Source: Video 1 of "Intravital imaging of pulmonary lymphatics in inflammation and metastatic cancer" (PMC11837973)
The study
The authors hold a piece of lung beside a pulmonary vein against a small suction window in living, anaesthetised, mechanically ventilated mice, and film collecting lymphatics and the cells in them.

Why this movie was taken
It examines lymphatic valves and lymph flow with the ventilator running or paused, in control mice and in mice given LPS (bacterial lipopolysaccharide) into the lungs one day earlier to cause acute inflammation. It appears to join several single-plane clips; labels give treatment, colours and, in at least some, ventilator state. Red is cell membranes (Rosa26 mTmG). Green changes: Prox1-eGFP (lymphatic endothelial cells) in the opening control clip, neutrophils in the closing LPS clip (probably MRP8-Cre:Rosa26 mTmG mice). Blue, where labelled, is blood plasma (probably injected Evans blue). The ventilator is set to 125 breaths per minute. Scale bars 50 µm; magnification differs between clips. Clocks are printed but may restart between clips.

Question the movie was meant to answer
How do valve movements and lymph flow in lung collecting lymphatics relate to ventilation, in control and LPS-treated mice?

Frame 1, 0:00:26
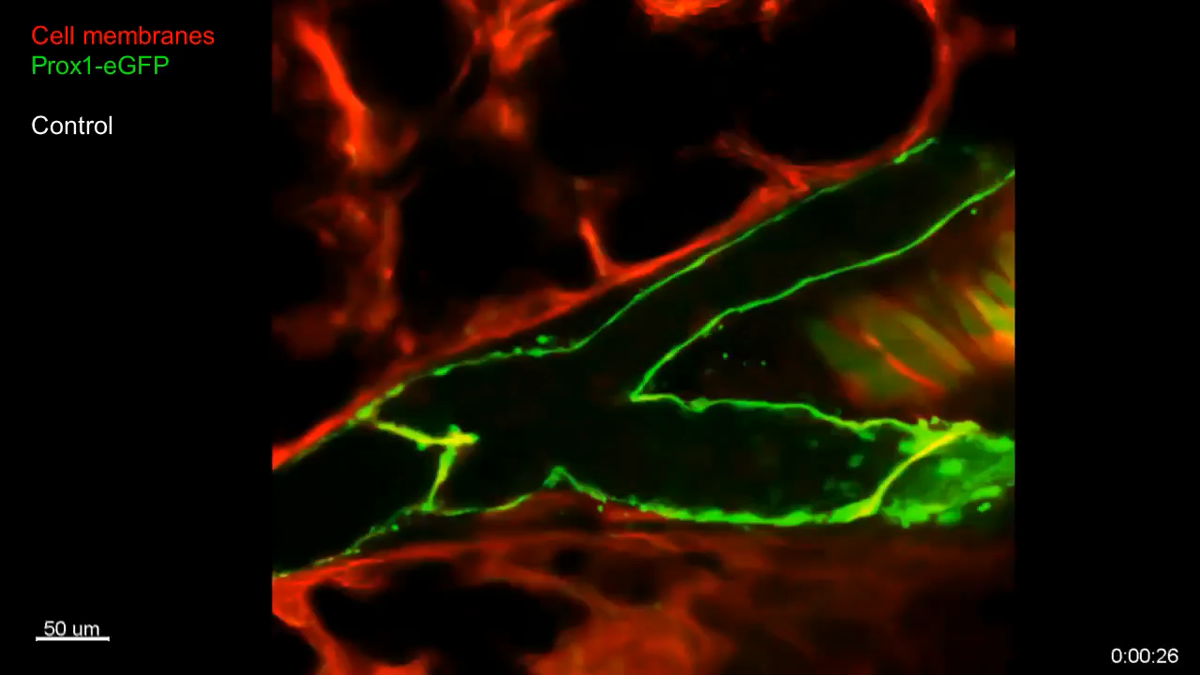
The system is a collecting lymphatic that carries fluid and immune cells out of the lung, and Prox1-eGFP marks its endothelium as a thin, continuous lining around a forked lumen. Alveoli, outlined by their membranes, lie against one side. The elongated, striated-looking cells between the branches, weakly positive for the reporter, are probably cardiac muscle of the pulmonary vein sleeve, since cardiomyocytes can also express Prox1.

Bicuspid valves, each a pair of endothelial leaflets, make lymph flow one-way: forward pressure parts the leaflets, and back-pressure presses them together. In many other tissues, muscle around collecting vessels pumps lymph. Lung collectors in mice are reported to have little such muscle, so breathing may supply the pressure swings. The experiment probes this by comparing valves with the ventilator running, at about one breath every half second, and paused, then in inflamed lung.

In this control mouse, the two leaflets in the common segment meet near mid-lumen, so the valve looks closed or nearly so in this plane. Their tips point toward the fork, which suggests that forward flow runs that way. A strongly labelled structure in the lower branch is probably a second valve. The lumen holds no obvious cells and the lymph is unlabelled, so one frame cannot show flow, and the ventilator state is not given.

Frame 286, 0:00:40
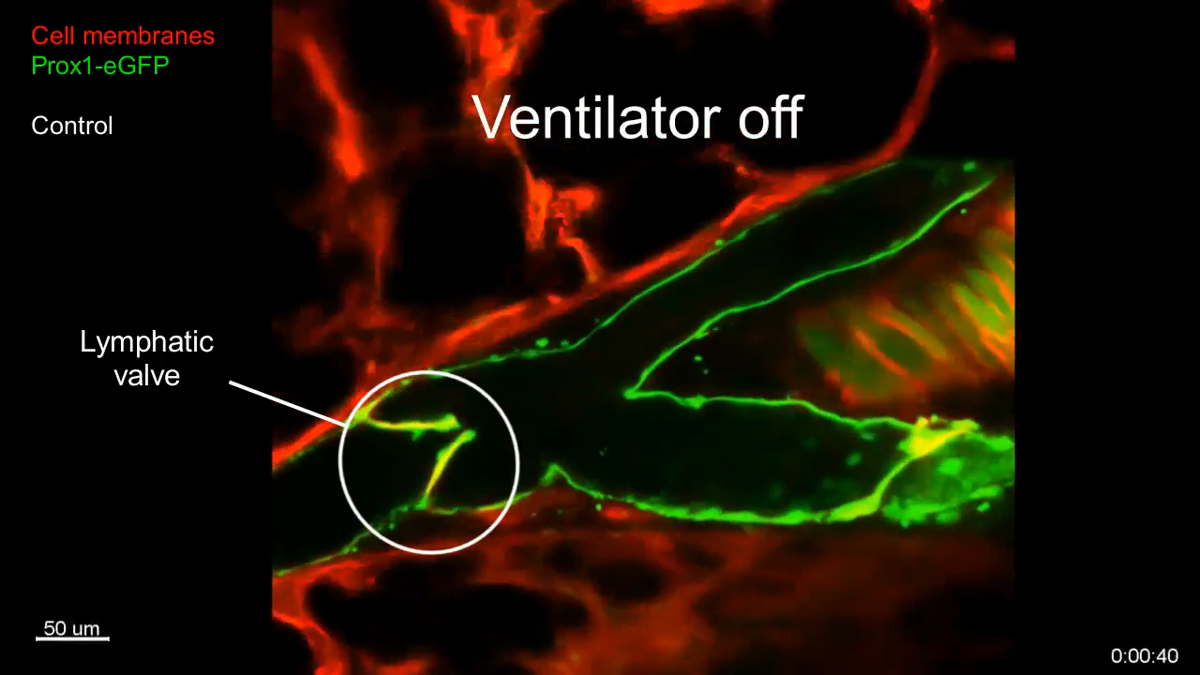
The valve works as a passive pressure gate that breathing drives. Its leaflets part and reseal over and over until about 0:00:38, roughly 1.8 times a second, close to the set ventilator rate of 2.1. Lung and probable cardiac muscle shift at the same rhythm. When shut, the leaflets bow away from the fork and meet along a short seam, as expected when pressure on the fork side exceeds that behind them. When parted, they straighten with tips toward the fork, supporting that as the forward direction.

The leaflets tend to part when the alveoli are wider and seal when they are smaller, so inflation probably pushes lymph forward. The match is loose, since similar alveolar outlines accompany both states. Lung collectors lack the smooth muscle that pumps lymph elsewhere [PMC10043242], which leaves outside forces as the likely drivers.

When the lung stops cycling at about 0:00:38, the beat of the valve stops with it. The leaflets halt narrowly parted and stay so while the alveoli slowly shrink. Cycling therefore needs ventilation here, but unlabelled lymph cannot show whether fluid still moves through the gap.

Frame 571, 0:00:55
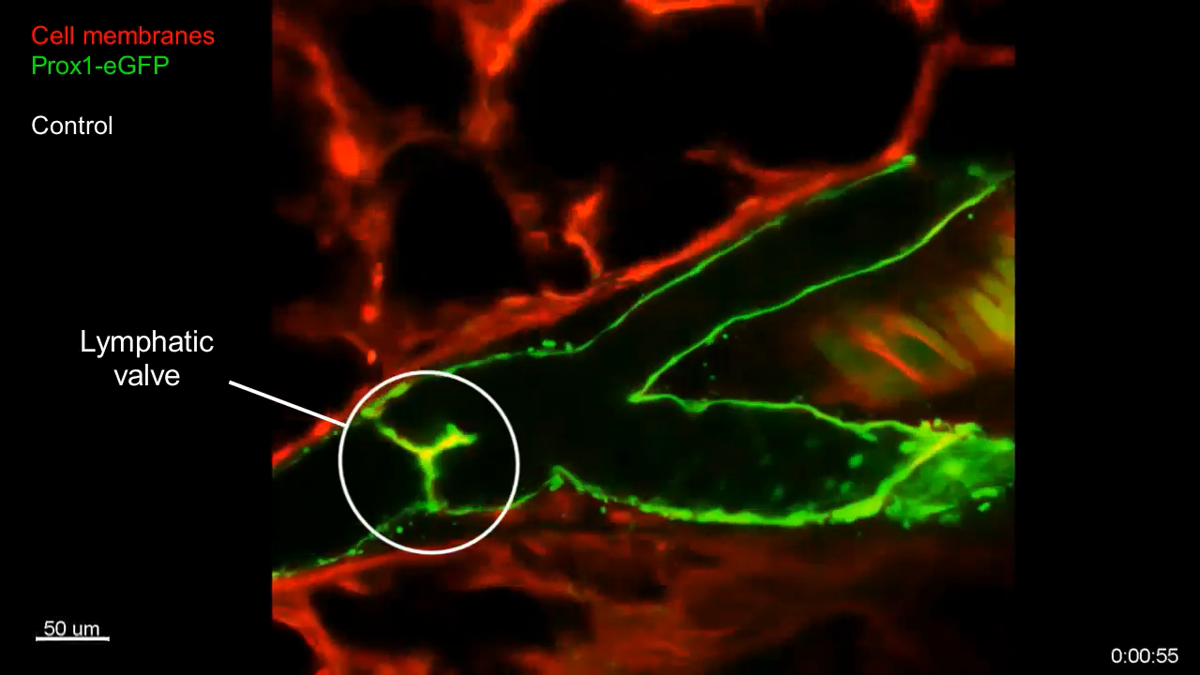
The valve stays narrowly parted for almost the whole pause, about ten seconds in all, without one closure. Pressure on the fork side therefore never exceeds that behind the leaflets enough to seal them, although the alveoli shrink steadily as the lung empties. Neither a particular lung volume nor the heartbeat is enough to shut this valve; closing it probably takes a pressure swing.

That swing comes at 0:00:48. The leaflets snap together within about a fifth of a second while the septa still look still and the label still reads ventilator off. Within another half second the lung jolts, the label goes and the leaflets part again. The closure so close to the restart probably belongs to the first returning breath, rather than to a slow drift of pressure during the pause.

The valve then resumes its earlier rhythm, about 1.8 openings a second. Each opening is brief, so the leaflets are sealed most of the time, bowed away from the fork by back-pressure. Lymph may move forward in small pulses, but flow remains unmeasured.

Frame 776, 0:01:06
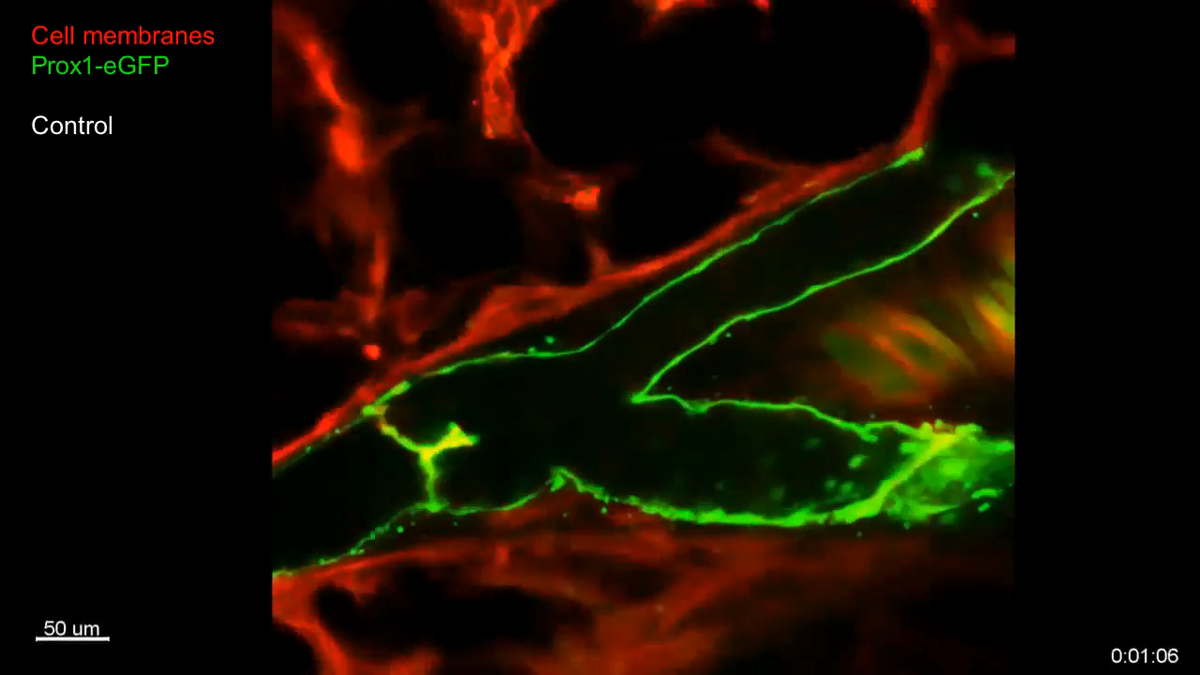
The valve keeps reversing its pressure load about once per breath, as it did before the pause. It parts briefly, including near 0:01:01, 0:01:03 and again about half a second later, and between these openings the leaflets are bowed shut away from the fork. Pressure behind them probably rises briefly above that on the fork side in each breath, perhaps passing a little lymph forward, before back-pressure reseals them.

The probable cardiac muscle beside the vessel enters the optical section most fully around the openings, and lung, muscle and valve all cycle at about 1.8 times a second. This ties the valve to movement of the lung and vein. The coupling is not exact, because the leaflets can be touching while the tissue is fully shifted; the valve probably follows pressure, which rises and falls slightly out of step with position. A shifted plane through the valve could exaggerate the gap, although the still-parted leaflets of the pause showed that opening is real.

Flow remains unmeasured, since the lymph carries no visible cells here.

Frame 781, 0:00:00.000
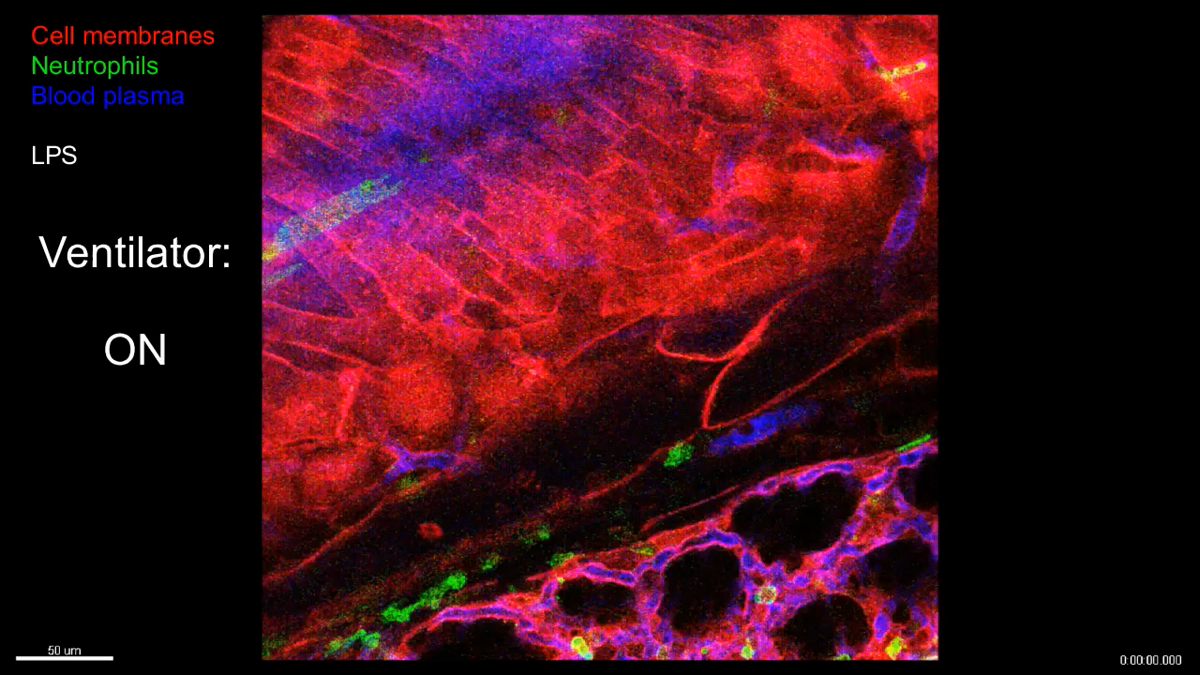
The movie now cuts to a different mouse, given LPS a day earlier, so nothing here continues from the control valve. This lymphatic runs between muscle cells, probably the cardiac sleeve of the pulmonary vein, and the alveoli. Its endothelium is now outlined only by membrane label. With the ventilator on, its valve looks shut in this plane: two leaflets belly toward one side and join in a seam pointing the other way, the shape of the back-loaded control valve. Inflammation has therefore not visibly prevented the leaflets from meeting.

Neutrophils, several of them elongated, line the tissue between lymphatic and alveoli, and others sit in the alveolar walls, consistent with LPS-driven recruitment, though no matched control is shown. Plasma fills the alveolar capillaries and the probable vein. A round, neutrophil-label-negative cell lies apparently in the lymph on the upstream side of the valve. It could serve as a natural flow tracer, but one frame gives no movement.

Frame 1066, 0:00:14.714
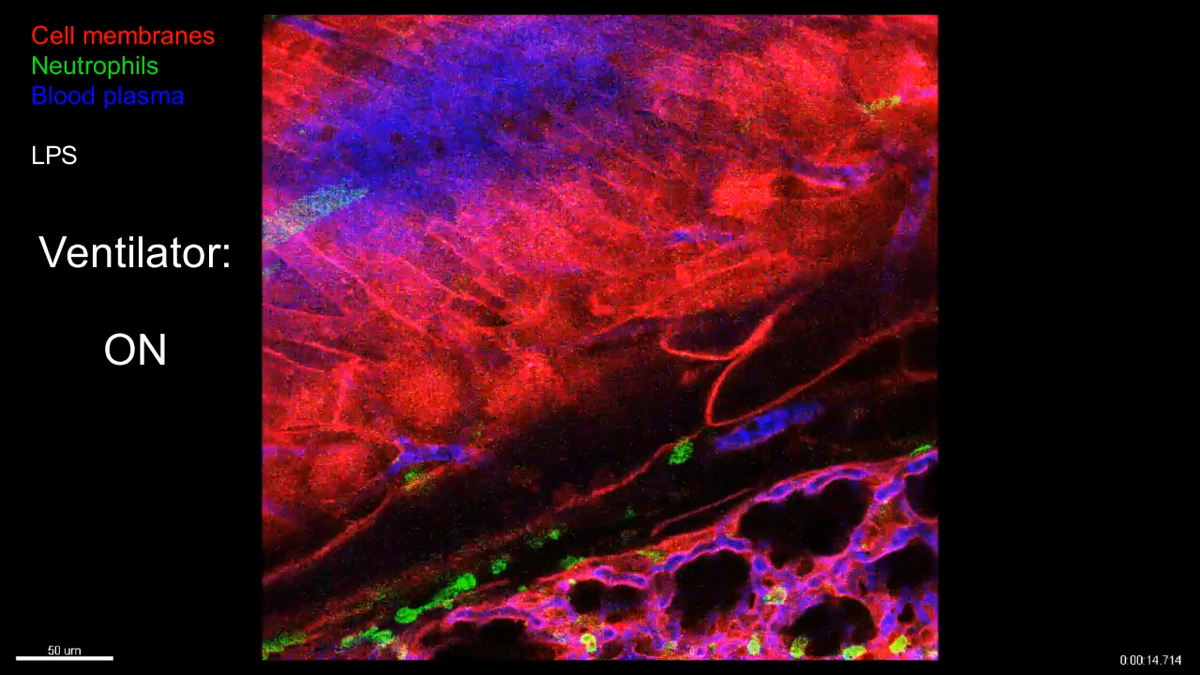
The LPS-treated lymphatic still has a working valve, and it beats with ventilation. Its leaflets straighten and part, then bow shut again, about 1.8 times a second throughout, in step with the shift of the surrounding tissue. Back-pressure probably falls, or upstream pressure rises, for a short part of each breath. This is the pattern of the ventilated control valve, so a day of inflammation has not stopped the leaflets from opening or sealing.

Cells in the lymph show that fluid moves. Upstream of the valve, a round neutrophil-label-negative cell jumps forward within the first fifth of a second, when the leaflets are parted, and then drifts back while they are shut. By about 0:00:00.8 a similar cell lies just beyond the leaflet tips, and by 0:00:01.5 it has travelled further downstream. Flow is therefore pulsatile, with net movement probably forward.

The plasma-filled vessel beside the valve dims in each opening as the tissue shifts, because it leaves the optical section or is squeezed. The neutrophils beside the lymphatic keep their places, so they are probably in tissue rather than carried in lymph.

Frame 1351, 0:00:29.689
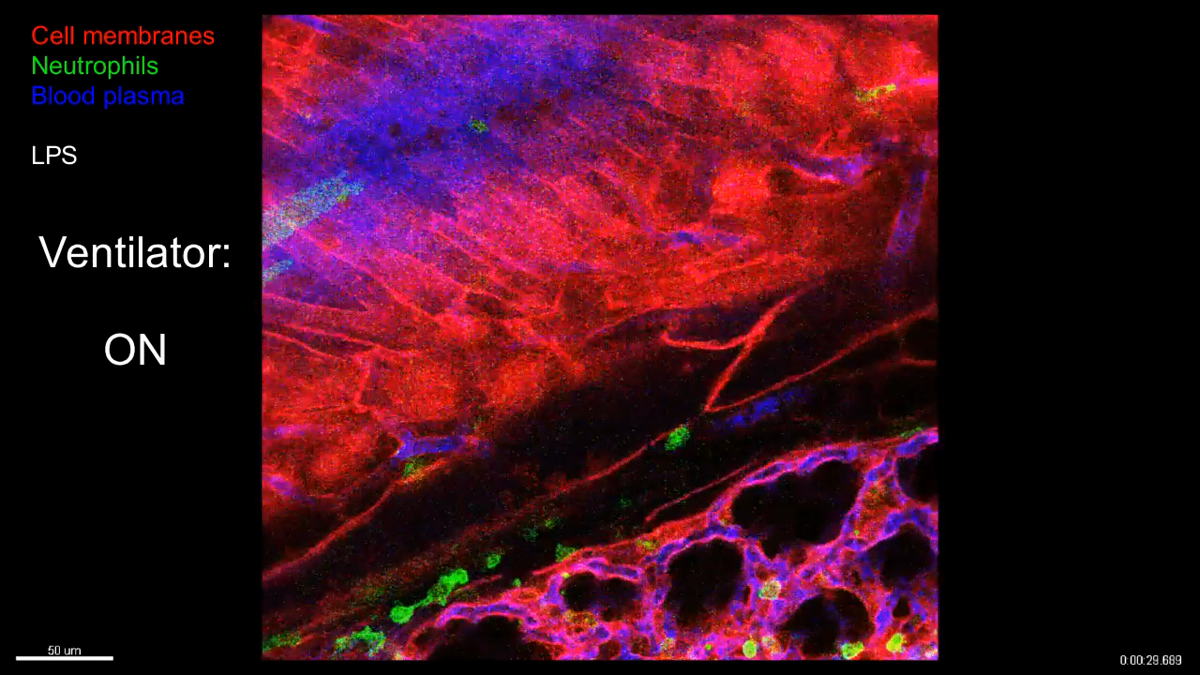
The inflamed lymphatic is carrying leukocytes forward through its valve, one breath-driven stroke at a time. Several round, neutrophil-label-negative cells, perhaps lymphocytes, dendritic cells or macrophages, can be followed. One approaches the leaflets at about 0:00:16.7 and lies beyond them by 0:00:17.5. A small group crowds into the gap near 0:00:20.6, with a cell beyond the tips a fifth of a second later. A third enters the field near 0:00:25, stands between the parted tips at 0:00:26.0 and is clear of them by 0:00:26.2.

The cells move in jumps of about 40 to 50 µm around each opening, and stall or drift back when the leaflets bow shut. Ventilation thus supplies the stroke and the valve limits the return, so the net flow is forward, at about 70 µm per second for the third cell.

The leaflets open about 1.8 times a second. Those that look straight with touching tips are probably caught between open and shut, because a valve that moves this fast passes through that shape in every breath. The neighbouring plasma-filled vessel dims with the same tissue movement. The neutrophils beside the lymphatic stay put.

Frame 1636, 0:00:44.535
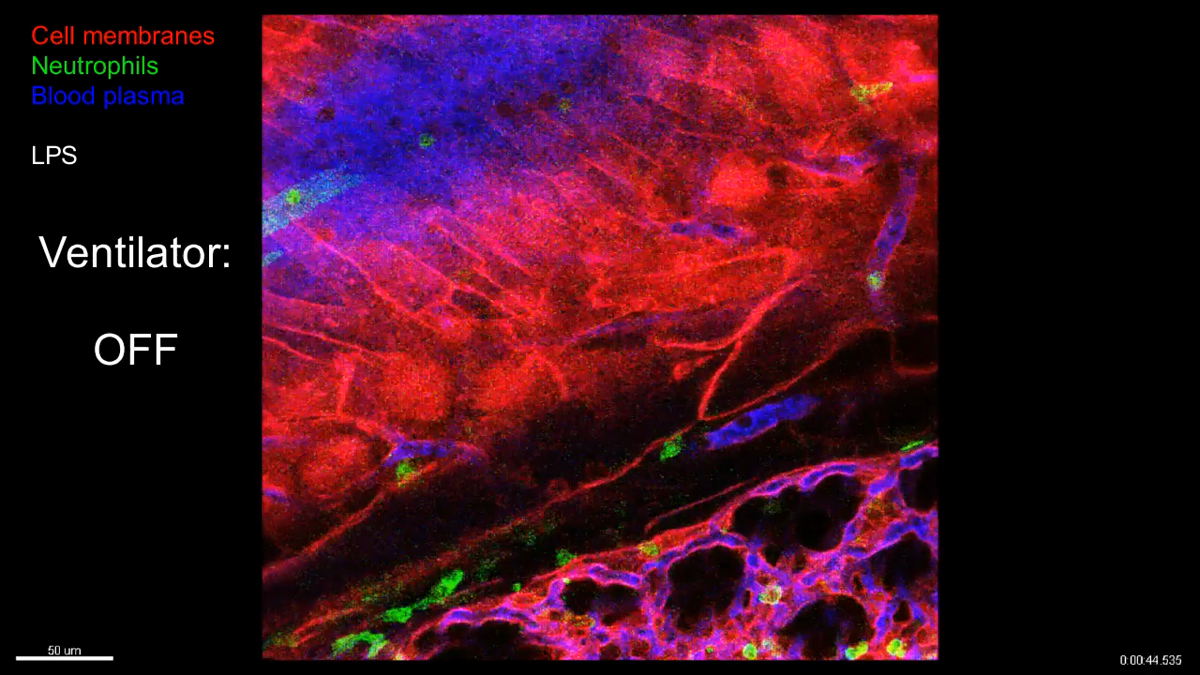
The inflamed lymphatic's valve keeps opening and closing with each breath until ventilation stops, and then relaxes slowly. Its leaflets part at, for example, 0:00:31.7, 0:00:34.4, 0:00:39.4 and 0:00:41.1, with bowed closures between. The label turns to off just before 0:00:42 and the lung stops cycling by about 0:00:42.2. The leaflets are first left bowed, then straighten over the next two seconds until they lie close together. The back-pressure left by the last breath is probably draining away, a much slower change than the breath-by-breath switching.

The small neutrophil-label-negative body just upstream of the leaflets was already there at many closures, so it is probably attached or part of the wall. No free cell is seen travelling through the lymph in the first seconds of the pause, so flow cannot be judged yet.

A neutrophil in a nearby plasma-filled vessel sits in one place for more than five seconds under ventilation. As the lung stops moving, it glides about 60 µm along the vessel in 2.5 seconds. That is far slower than expected of a freely carried blood cell, so it was probably held against the wall and then rolled or squeezed onward.

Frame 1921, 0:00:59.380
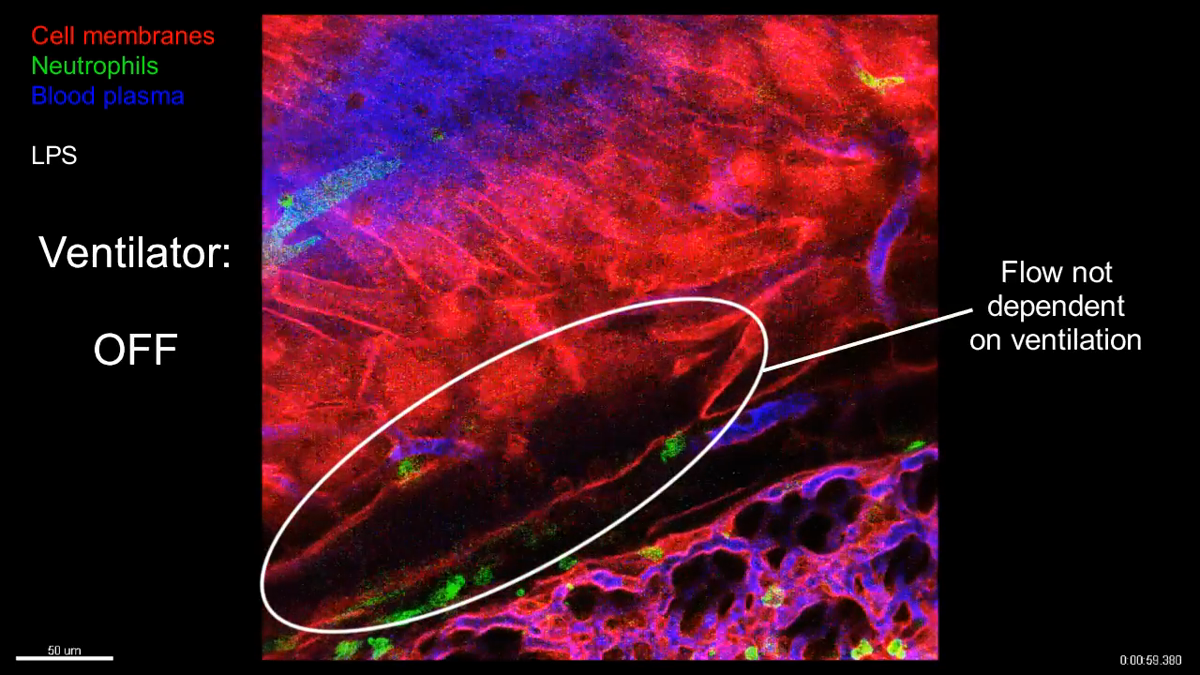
Lymph still moves forward although ventilation is off. From about 0:00:58.1 a clump of neutrophil-label-negative cells enters the upstream lumen and travels along the vessel toward the valve, covering about 145 µm in 1.2 seconds, roughly 0.1 mm per second. It advances unevenly, with a brief stall or slight retreat. This supports the authors' annotation that flow here does not depend on ventilation, though it is the only free cell group that I can follow so far in the pause.

The leaflets fit that reading. They lie straight and close together, tilted partly into the optical section, and never return to the bowed, back-loaded shape, so pressure behind them must roughly match or exceed that ahead. The control valve also stayed unloaded in its pause. LPS probably makes capillaries leakier, and the extra interstitial fluid could push lymph along. Brief jolts of the tissue recur through the pause, perhaps from the heartbeat or from gasps, and could add the uneven steps.

Round cells on the lymphatic wall do not move, so some leukocytes are probably held there. Neutrophils in the probable vein slide along it at about 20 µm per second, as expected of rolling on the vessel wall.

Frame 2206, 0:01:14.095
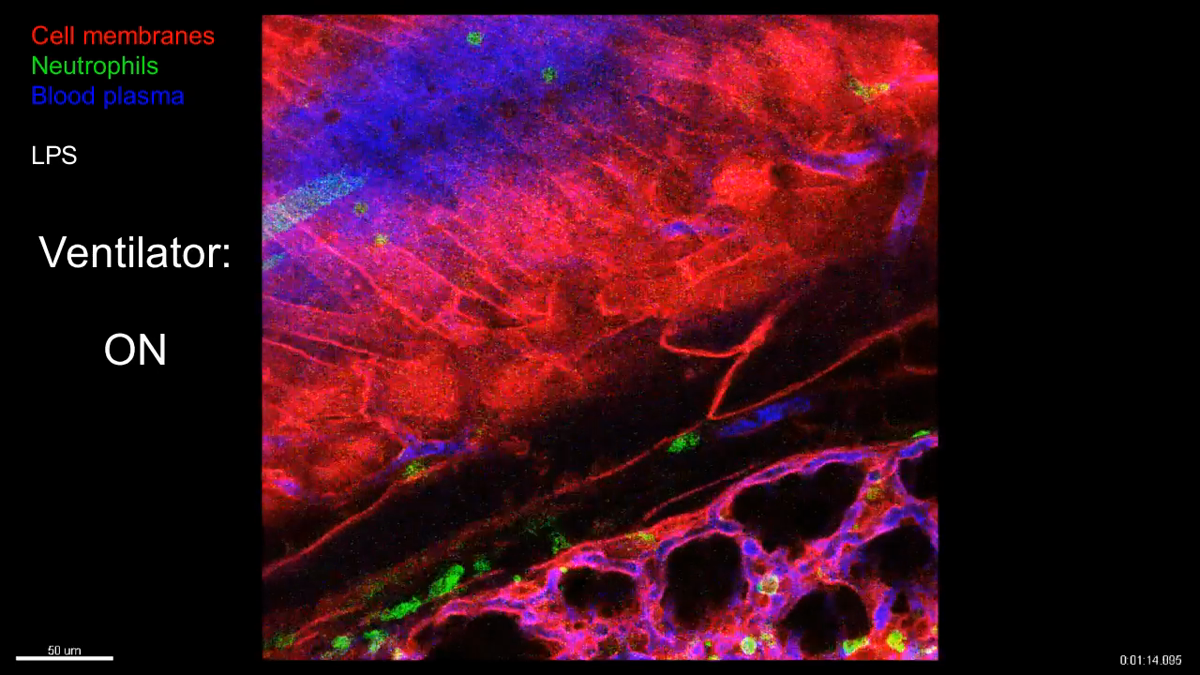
The inflamed lymphatic first finishes its flow without ventilation, then returns to breath-driven pumping. The clump of cells keeps advancing with the ventilator off and nears the leaflets by about 0:01:00.2, then is lost from the plane, so its passage through the valve is not seen.

The airspaces widen from about 0:01:02.3, a second before the label turns to on, so air is re-inflating lung that had partly deflated. The leaflets are still straight just before 0:01:03. Soon after it they bow and join, and near 0:01:04 they part again. From then on they open and close about 1.8 times a second. Ventilation both loads and unloads this valve: each breath adds a swing of pressure in each direction to a flow that can run without it.

Neutrophil-label-negative cells reach the downstream side of the leaflets, one at 0:01:04 while another is still upstream, and one near 0:01:06. Another moves toward the valve after 0:01:13. Their transport again goes with the openings.

The neighbouring plasma-filled vessel dims as the tissue shifts with each breath. The neutrophils beside the lymphatic stay put.

